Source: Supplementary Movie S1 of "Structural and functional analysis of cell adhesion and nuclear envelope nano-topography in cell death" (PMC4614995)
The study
The authors treat HK-2 cells (a normal human kidney cell line) with one of two DNA-damaging drugs, doxorubicin (1 µM) or etoposide (50 µM), and study cell size, attachment to a surface, and the surfaces of the cell and nucleus during cell death.

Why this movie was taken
It gives a direct view of living cells alongside the paper's other measurements of cell size and adhesion. It covers control, DMSO (solvent control), doxorubicin- and etoposide-treated cells. The first frame is labelled "Control"; the conditions seem to follow one another in a single panel, but their order after the control is not stated, so rely on on-screen labels. Images are greyscale transmitted light with no fluorescent marker. In the related adhesion experiments, cells were treated for 72 h, detached with trypsin-EDTA and re-seeded; this probably applies here, but is not stated for the movie. The frame interval and total duration are not given. A small printed scale bar at lower left is hard to read. Many frames are repeats.

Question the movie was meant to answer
How do size, shape and attachment to the dish compare over time between control, solvent-treated and drug-treated cells?

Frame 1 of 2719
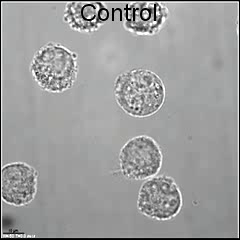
These untreated HK-2 cells, from human kidney proximal tubule epithelium, are still round and unspread, the state expected soon after trypsin detachment and re-seeding, although that step is not confirmed for this movie. Normally such cells settle, bind adsorbed matrix proteins through integrins, and build focal adhesions linked to actin. Arp2/3-driven actin polymerization then pushes out a thin lamella, and the cell flattens against cortical tension.

Here that tension still dominates: each cell has a near-circular outline with a sharp refractile rim and no lamella around it. Several cells carry small beads or ruffled knobs at the edge, probably small blebs or folds of surplus membrane that could feed later spreading; blebbing alone does not mean apoptosis. One cell extends a fine, straight process onto the bare substrate, perhaps a filopodium making early contact, and touches a neighbour. Granules and vesicles fill the cytoplasm, and clear, rounded vacuole-like compartments show in some cells.

The experiment asks whether doxorubicin or etoposide, which trap topoisomerase II on broken DNA and trigger damage signalling, alters cell size and this capacity to attach and spread. These control cells supply the baseline; one frame cannot show how firmly they are attached.

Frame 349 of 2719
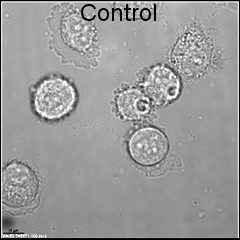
The control cells are moving from weak attachment to early, uneven spreading, over about 93 minutes if the small clock is read correctly. The fastest was one of the two touching lower cells: it drifted to the upper right, put out a lamella, and within about ten minutes lost its sharp rim and flattened into a thin granular sheet at least one and a half times its original diameter, before passing largely out of view. Probably Arp2/3-driven actin growth outran cortical tension there as integrin adhesions formed. Its former partner threw out large clear blebs, took them back and kept a narrow skirt, as has the cell at the left edge; the uppermost cell now has a broad, scalloped lamella on one side. A cell that came in from the right edge bears fine radial fibres, either filopodia or retraction fibres. One isolated cell stays round and knobbly.

The large central cell very probably divided: about 40 minutes in, it elongated, pinched at a furrow-like waist and became two smaller cells joined at a blebbing contact, with a combined volume close to the original. No chromosomes can be seen, but the pinch fits cytokinesis, so its earlier roundness may partly have been mitotic. The daughters remain paired and rounded, each holding a vacuole-like body, with blebs that do not by themselves suggest death.

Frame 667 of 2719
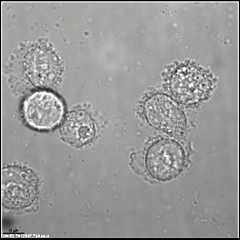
The control cells are probing and crawling rather than spreading steadily. Over about 85 more minutes by the clock, the uppermost cell drew in its lamella, rounded up, then built a new one on another side, and the lower central cell likewise moved its protrusion to its opposite flank. Early adhesions probably do not yet hold each lamella against actomyosin contraction, so my earlier reading of progressive spreading was too simple.

The upper right cell swelled into large, clear blebs, then resumed a rounded outline with a fine fringe. In other cells, blebs form where membrane lifts off the cortex and retract as actin and myosin reassemble beneath; this recovery argues against apoptosis.

The presumed daughters separated, which fits division but does not prove it; only one still shows a distinct vacuole-like body. The unspread refractile cell shifted late and now touches two neighbours, perhaps because it is loosely attached.

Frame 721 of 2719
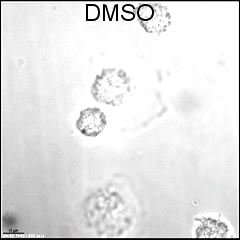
These are now different HK-2 cells, in the DMSO solvent control, and one of them is already spreading while the others are still weakly held spheres. The clock restarts and reaches only about ten minutes, if read correctly, so comparison with control cells followed for three hours would be unfair. The larger central cell still has a round body, but a thin arc appeared around it within about six minutes and then moved outward on one side, probably an actin-driven lamella advancing ahead of an unflattened body. The other outlines are knobbly, probably from folded surplus membrane and small blebs, with no clear lamella. The smaller cell appeared after the start and shifted about before reaching the larger one, without extending any protrusion, and another cell entered at the lower right, which points to drift or settling rather than crawling. The lowest cell became blurred, so it probably sits at another height, and its apparent size is unreliable. The fading halos and paler interiors accompany rising brightness, so they do not show swelling or lysis. Nothing yet suggests solvent toxicity.

Just before the control sequence ended, the upper right cell enlarged its blebs again, so its earlier recovery was one phase of repeated blebbing rather than a lasting return to calm.

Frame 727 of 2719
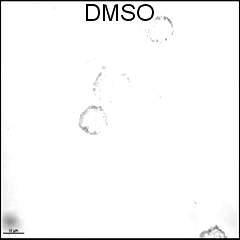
The DMSO group seems to include one cell with a foothold and others that still drift. The cell nearest the label and the one at the lower right moved by up to about a third of a cell diameter in roughly the same direction, the latter partly leaving view. The central pair barely moved apart from drawing slightly closer. This difference argues against a shift of the whole field, and movement without a visible leading edge fits passive drift better than crawling, probably before integrin adhesions are firm. The larger central cell's steadiness fits the lamella it had already extended, although staying put does not prove attachment.

The smaller central cell keeps nearly the same diameter, so it is neither clearly swelling nor shrinking. The lamella's disappearance, the larger cell's broken outline, the emptied interiors and the loss of the lowest cell all come with severe overexposure, so they are not evidence of retraction, lysis or detachment. Solvent toxicity remains unsupported.

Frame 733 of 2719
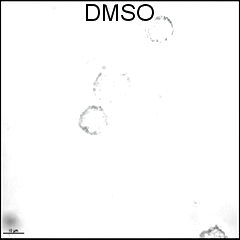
The DMSO cells show no biological change here: each rounded body keeps the same position, diameter and broken rim, down to the small knobs along the smaller central cell's edge. Live, weakly held cells would normally show some membrane flicker or drift, so such an exact match suggests a repeated exposure with little or no real time passing, and the clock cannot be read to check.

This stillness therefore does not show that integrin adhesions have firmed up, or that the two cells that shifted earlier have now anchored. It also says nothing about whether cortical activity has stopped. Overexposure still leaves only fragments of each outline and hides the lamella that the larger central cell had extended earlier, so whether that cell is spreading further remains open.

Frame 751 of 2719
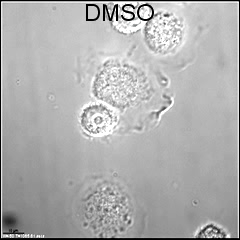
The DMSO-treated cells can attach and spread, and the larger central cell is still driving a broad, thin lamella away from its small neighbour. This sheet began in the first ten minutes, reappears as the view clears with a fairly smooth outer arc, and now has a thick, folded, uneven rim. This is probably ruffling, in which actin polymerization still pushes the membrane but weakly adherent stretches lift and fold back. The cell body now looks broad and granular, having lost its earlier halo, although focus and exposure changed too. The lowest cell has a faint skirt around much of its granular body, a more even form of spreading, and a thin margin also lies beside the upper right cell. The small central cell stays round and refractile, with a vacuole-like body inside, so spreading is as unsynchronized as in the controls.

Overexposure hid when the lowest and upper right cells formed their margins, and it makes the cells' apparent enlargement unreliable. Their protrusions argue against the solvent blocking spreading.

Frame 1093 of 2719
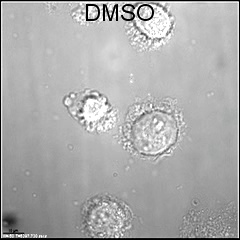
The DMSO-treated cells are moving from broad lamella extension to crawling and reshaping, over about 87 minutes if the clock is read correctly. The larger central cell drew in its lamella and shifted its body in the direction that lamella had faced, separating from its nearly stationary small neighbour. This fits actomyosin pulling the body toward adhesions at the front.

That cell and the upper right one now have granular skirts around a sharply bounded round centre, either a thick domed body or a prominent nuclear region; focus may contribute, so the boundary does not prove nuclear swelling. At lower right, a refractile round cell flattened into a wide granular sheet, the clearest sign of spreading here.

The small central cell first looked flatter, then became compact and highly refractile, and now bears clear blebs on the side away from its former neighbour, with a granular apron opposite. Contraction is likely, but its fate is unresolved; control cells also blebbed.

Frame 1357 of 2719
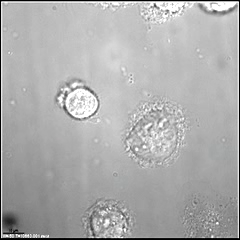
The DMSO-treated cells are diverging: the larger central cell holds its spread, while its small neighbour gives up its foothold and rounds up, over about 70 minutes if the clock is read correctly. The small cell first covered itself in clear blebs, then drew in its granular apron and became a nearly smooth sphere, and it now bears a fresh cluster of blebs on the side away from the larger cell. High cortical tension with adhesion loss probably drove this. Mitotic rounding is possible, but no chromosomes or furrow are visible. Without fragmentation or lysis, apoptosis remains unproven.

The larger cell keeps a granular skirt on all sides while its inner boundary turns oval and partly fades, perhaps as the domed body flattens, although focus changed meanwhile. It shifted only slightly, so the earlier crawling has largely given way to spreading in place. The lower right cell remains a thin sheet, now with a faint, broad margin. Sustained spreading beside rounding suggests cell-to-cell variation rather than uniform solvent toxicity.

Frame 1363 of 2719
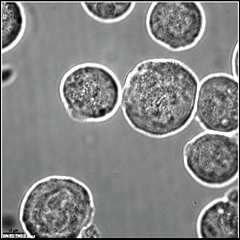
A new set of HK-2 cells is starting out as rounded, unspread bodies, so the spread DMSO cells did not round up; they were replaced. This is probably one of the drug-treated groups, but I can read no condition label, so I cannot say doxorubicin or etoposide. No clear lamella surrounds any cell, and the outlines hold still in this brief stretch, so cortical tension still outweighs adhesion, as in the earlier groups at their start.

The large central cell is about a third wider than its left neighbour, or more than twice its volume if both are near-spherical. Topoisomerase II poisons can arrest cells in G2 while growth continues, but normal size variation or differences in flattening could also explain this. The left cell carries a clear crescent, probably a shallow bleb, and small bodies beside two lower cells could be blebs or fragments. Most outlines remain intact and interiors granular, so these cells do not show widespread lysis or late apoptosis.

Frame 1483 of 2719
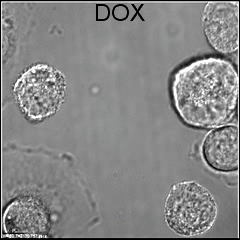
Doxorubicin-treated HK-2 cells can still attach and spread, and the lower left cell shows it best: over about 36 minutes, if the clock is read correctly, it changed from a dome into a body ringed by a very broad, thin lamella. Its ragged margin appeared first, then the sheet widened well beyond the original cell edge while the central body looked narrower. Actin-driven protrusion, with integrin adhesions holding the sheet, probably moved cytoplasm and folded membrane outward, though focus also changed. The upper left cell had a skirt early on, and the cell below the large one now has thin, folded margins. The label identifies this group as doxorubicin.

Spreading is uneven. The large cell stays domed and moves right with its neighbours without clearly swelling, so weak adhesion is plausible. The left cell briefly elongated, then rounded again with a rough, granular edge, probably cortical remodelling. A passing cell touched it and left, consistent with floating. No visible cell has clearly lysed or broken up, so drug-induced death remains unproven.

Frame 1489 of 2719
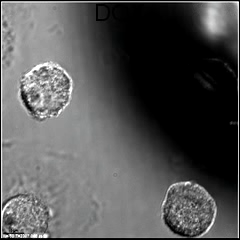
The doxorubicin-treated spread cell keeps its foothold: the lower left cell's lamella still reaches about as far from its domed body, with faint traces of its margin near their earlier positions. Integrin adhesions probably still hold the sheet against actomyosin tension. Its folded rim has lost contrast, so ruffles may have flattened, but a focus change could do the same.

The left cell moved about a tenth of its diameter toward the open substrate, and its interior became patchier without clear swelling or shrinkage. With no leading lamella visible, rolling or drift is as plausible as crawling. The lower right cell remains rounded and intact, with a smoother, more refractile rim.

The large cell and its neighbours have not demonstrably died or detached; something out of focus, perhaps a bubble or droplet, blocks their light. A faint arc matches the large cell's earlier upper edge, suggesting it is still there.

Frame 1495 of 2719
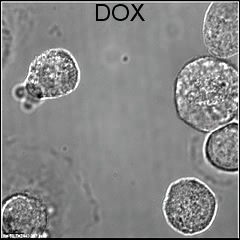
The doxorubicin-treated left cell is becoming polarized and moving away from its former spot. Its body shifted by about a third of its diameter and turned from round to pear-shaped, with the narrow end trailing. Two or three small spheres cluster at that end, close to where the cell's earlier edge lay. The taper suggests a rear attachment resisting contraction or drift, a firmer hold than the rolling I considered before. The spheres could be blebs, shed fragments or captured debris; with the cell body still intact, they do not establish apoptosis.

The large cell and its neighbours survived the passing obstruction, showing continuous outlines and filled interiors. The large cell is now nearly half again as wide as the left cell and presses against the cell below. Coarse, vacuole-like texture surrounds its finer central region, but the obstruction hid any growth and focus may exaggerate it. The lower left cell's lamella keeps most of its reach, so its adhesions probably still hold.

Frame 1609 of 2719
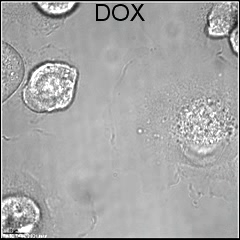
The large doxorubicin-treated cell has finally spread, turning from a sphere under tension into a thin sheet. The cell beneath it led the way: its lamella widened, its dome faded and it became a granular sheet while the large cell was still sharply domed and moving out of line with its upper neighbour. Folded lamellar margins then appeared beyond the large cell's own edge, and soon after, its refractile rim vanished between two successive time points about two minutes apart, leaving granules, probably perinuclear organelles, over a broad, faint apron. Actin-driven protrusion and new adhesions probably pulled the body flat. Lysis could also erase the rim, but the lamella appeared first and its apparent leading edge moved outward, which favours spreading. The smooth crescent beside the granules may be the nucleus, a vacuole or remaining dome; a smooth rounded body lay there before the dome collapsed.

My reading of the left cell as polarizing and leaving was premature: its taper disappeared quickly, the spheres were later lost from view, and it stayed nearby, with faint margins now around it. The lower right cell left view still rounded, probably poorly anchored. Thus doxorubicin has not abolished spreading, though timing varies widely between cells.

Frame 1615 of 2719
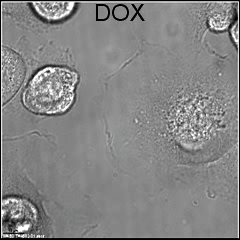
The large doxorubicin-treated cell is alive and polarizing: its outer margin advanced slightly over open substrate as a longer ruffled edge, while its granules and the crescent beside them moved together toward that side by about a fifth of the granular region's width. A smooth arc now borders the opposite side, perhaps its rear or a neighbour's margin. Actin assembly at the front, with actomyosin pulling organelles forward, would explain this, and such coordination makes lysis much less likely. The crescent is therefore probably part of the cell, such as the nucleus or remaining dome.

The left cell is also extending a ragged lamella past its upper side, while its body became more oval, kept a knob and shifted slightly downward. The upper right cell shows a folded margin facing the large one. These cells still build protrusions under doxorubicin, though their bodies remain domed. The pale, smooth body at the left edge stays intact; swelling is possible but unproven.

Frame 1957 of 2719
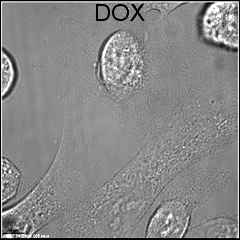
The doxorubicin-treated cells have moved from spreading to elongated, polarized shapes, which takes mature adhesions and organized actomyosin tension. The large cell's round cluster of granules stretched progressively into a long diagonal band with nearly straight or concave edges, probably under tension between distant adhesions. An oval with nucleolus-like bodies emerged beside the granules as it flattened, supporting a nucleus rather than a vacuole as the origin of the earlier crescent.

The lower left cell flattened later and pulled into a tapering shape, with a concave edge and a wide, faint fan of lamella reaching up the field. The left cell first contracted, then smoothed and flattened, put out a thin lamella on its right and travelled about one and a half diameters that way; it did eventually leave its spot, while other cells moved differently, which argues against field drift.

A newcomer at upper right is still rounded and was knobbly before its rim smoothed. No cell visibly lysed or fragmented, so doxorubicin damage has not prevented adhesion or migration in these survivors.

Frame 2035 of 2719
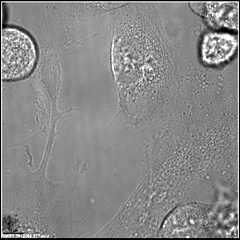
The doxorubicin-treated cells are still remodelling actively, with some settling onto the substrate while a broad lamella gives up ground. The central oval cell, a sharp dome before, gradually flattened: its rim faded, granules spread outward, and a nucleus-like region with several dense bodies became clearer. It now tapers downward, with one taut edge and fine straight fibres reaching over open substrate, probably retraction fibres held by old adhesions.

The lower left cell's taut body edge gave way early to a flat patch of scattered granules, so its body probably flattened. Its broad fan meanwhile narrowed to a faint, lengthwise-streaked band, and over roughly the last five to seven minutes this drew in to a thin, branched stalk with concave sides and folded tips. Actomyosin contraction probably gathered membrane between the few remaining adhesions; the stalk's ownership is uncertain, and focus may have sharpened it. So the mature adhesions I inferred there did not last everywhere.

At upper right, a refractile round cell arrived against the earlier newcomer, which now shows a thin margin. The large cell's granular band broadened, suggesting further spreading. Several cells shifted the same way, so some displacement may be field drift. No visible cell has fragmented.

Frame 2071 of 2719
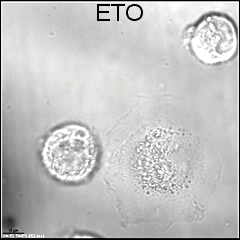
Etoposide-treated HK-2 cells can also attach and spread, and one does so quickly. These rounded cells replaced the doxorubicin group, so the spread cells did not round up. The central right cell began as a sharp dome, then folded margins appeared beyond it before its rim broke up and vanished. It is now a thin, angular lamella, roughly twice the original diameter across, reached within about eight minutes if the clock counts seconds. Actin-driven protrusion probably ran ahead while new integrin adhesions let the dome collapse. Its angular, ragged edge suggests uneven anchorage. Granules spread around a smooth, pale area on one side, probably the nucleus, as in the large doxorubicin cell. The advancing margin argues against lysis.

The left cell, initially slightly wider, stays round, so size alone does not set spreading time; its brighter rim may be focus. The upper right cell keeps a persistent cluster of small blebs but remains intact, so apoptosis is unproven.

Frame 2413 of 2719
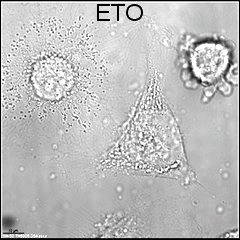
Etoposide-treated cells are diverging: two more spread dramatically while another retracts into a blebbing ball, over about 90 minutes if the clock is read correctly. At the bottom, a cell whose dome was only partly in view lost its rim almost at once and became a broad, nearly transparent sheet with sparse granules around a small dense centre, later drawing back out of view. The left cell stayed round for about an hour, then put out folded lamellar margins, lost its refractile rim and spread its granules. They now lie well beyond the original edge in roughly radial rows around a smaller, sharply bounded centre, either a residual dome or the nuclear region. Outward transport along microtubules may add to flattening here; lysis could scatter granules too, but the earlier margin and fine radial fibres favour spreading.

The central cell repeatedly rebuilt its protrusions, touched the left cell, then let go. It is now triangular, its taut edges and corner fibres suggesting actomyosin pulling between a few adhesions.

The upper right cell flattened for nearly half an hour, then within a step of about two minutes a refractile sphere stood in its place, and large clear blebs soon covered it. Abrupt cortical contraction with adhesion loss is likely, though a floating cell landing there is not fully excluded. This could be early apoptosis, but controls blebbed and recovered, and no fragmentation is clear.

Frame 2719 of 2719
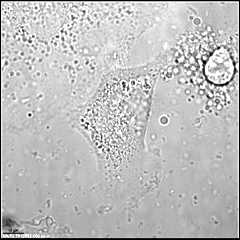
The upper right etoposide-treated cell now appears to be dying by apoptosis, going beyond the reversible blebbing of the controls. Its large blebs gave way to crowded small beads on one side of a shrinking refractile body, then to a wide halo of mostly separate-looking spheres. The remaining body briefly bore a second lobe and is now smooth and teardrop-shaped. In other cells, caspase-activated ROCK1 drives such myosin contraction and fragmentation; that step is inferred here, and secondary lysis remains possible.

The central cell drew in its corners and became compact, then respread with concave edges, so its adhesion remains dynamic. A beaded strand links its upper corner to the dying cell's debris. Kidney tubule cells can engulf apoptotic bodies, but no uptake is visible.

The left cell's sharp centre faded while its granules spread further, supporting a residual dome that flattened, though focus also changed. Etoposide thus leaves neighbours with different fates; one field cannot give death rates or adhesion strength.

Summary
HK-2 cells start as spheres under cortical tension and spread when actin-driven protrusions gain integrin anchorage; both mechanisms are inferred, as nothing is labelled. Each condition seems to cover about three hours if its clock counts seconds.

Controls (frames 1 to about 680) extended and withdrew lamellae and blebbed reversibly. One flattened into a thin granular sheet in about ten minutes (by frame 206), and one very probably divided, pinching at a waist near frame 161. In DMSO (about 681–1357), one cell had a lamella within about six minutes, crawled and then held its spread while its small neighbour rounded up and blebbed.

Doxorubicin-treated cells (about 1361–2036) spread at different times. One had a very broad lamella by about 36 minutes (frame 1483), the large domed cell flattened by frame 1609, and several cells later polarized, moved or partly retracted.

In etoposide (about 2041 to 2719), one cell spread within about eight minutes, another became a broad transparent sheet (2261) and a third dispersed its granules widely. A fourth flattened, then rounded up abruptly (2401), and by the end was a shrunken body amid separate-looking spheres, probably apoptotic. Neither drug abolished spreading here.

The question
The movie answers this partly. Shape is clearest: all groups begin rounded and some cells in every group become thin sheets. The largest fully visible sheets are in the drug-treated groups (1615, 2261, 2719), but their cells also started larger, and the control sheet ran out of view. Extensive fragmentation appears only with etoposide (2719).

Size is suggestive. With the printed scale bar equally long, two whole doxorubicin cells (1361) measure about 1.2 and 1.6 times the mean control diameter (frame 1), and etoposide cells (2041) about 1.1 to 1.3 times, whereas DMSO cells (691) are no wider than controls. With only a few cells per group, differing halos and possible differences in flattening, this is not a firm comparison.

Attachment is inferred from spreading, crawling and retraction, so adhesion strength is not measured. Cells that failed to attach after treatment may also be missing, which would favour survivors.

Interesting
1. Drug-treated survivors become very broad and granule-rich (1615, 2719). This could be a senescence-like state with growth after G2 arrest and more lysosomes, or simply flattening that exposes organelles, as in the control sheet (206). Confidence is low. Measure cell volume and DNA content, and stain for p21, LAMP1 and senescence-associated β-galactosidase.

2. The lamella can expand long before the cell body collapses, most clearly in the lower left doxorubicin cell (1483) and also in the larger DMSO cell (706–721), so it does not need the drugs. The collapse itself can be sudden, within about two minutes in the large doxorubicin cell (1596–1601). Edge protrusion and body flattening may be separately controlled, perhaps with cortical tension or a stiff nucleus delaying collapse. I am fairly sure of the sequence, but not the cause. Image actin, paxillin and nuclear height in 3D, with mild myosin inhibition.

3. The etoposide cell spread before it broke up, and a beaded strand links its debris to a living neighbour (2719). Attachment therefore does not guarantee survival, and the neighbour might engulf debris. Death is likely; uptake is speculative. Combine caspase-3 and annexin V reporters with pH-sensitive labelling of dying cells, and block KIM-1.

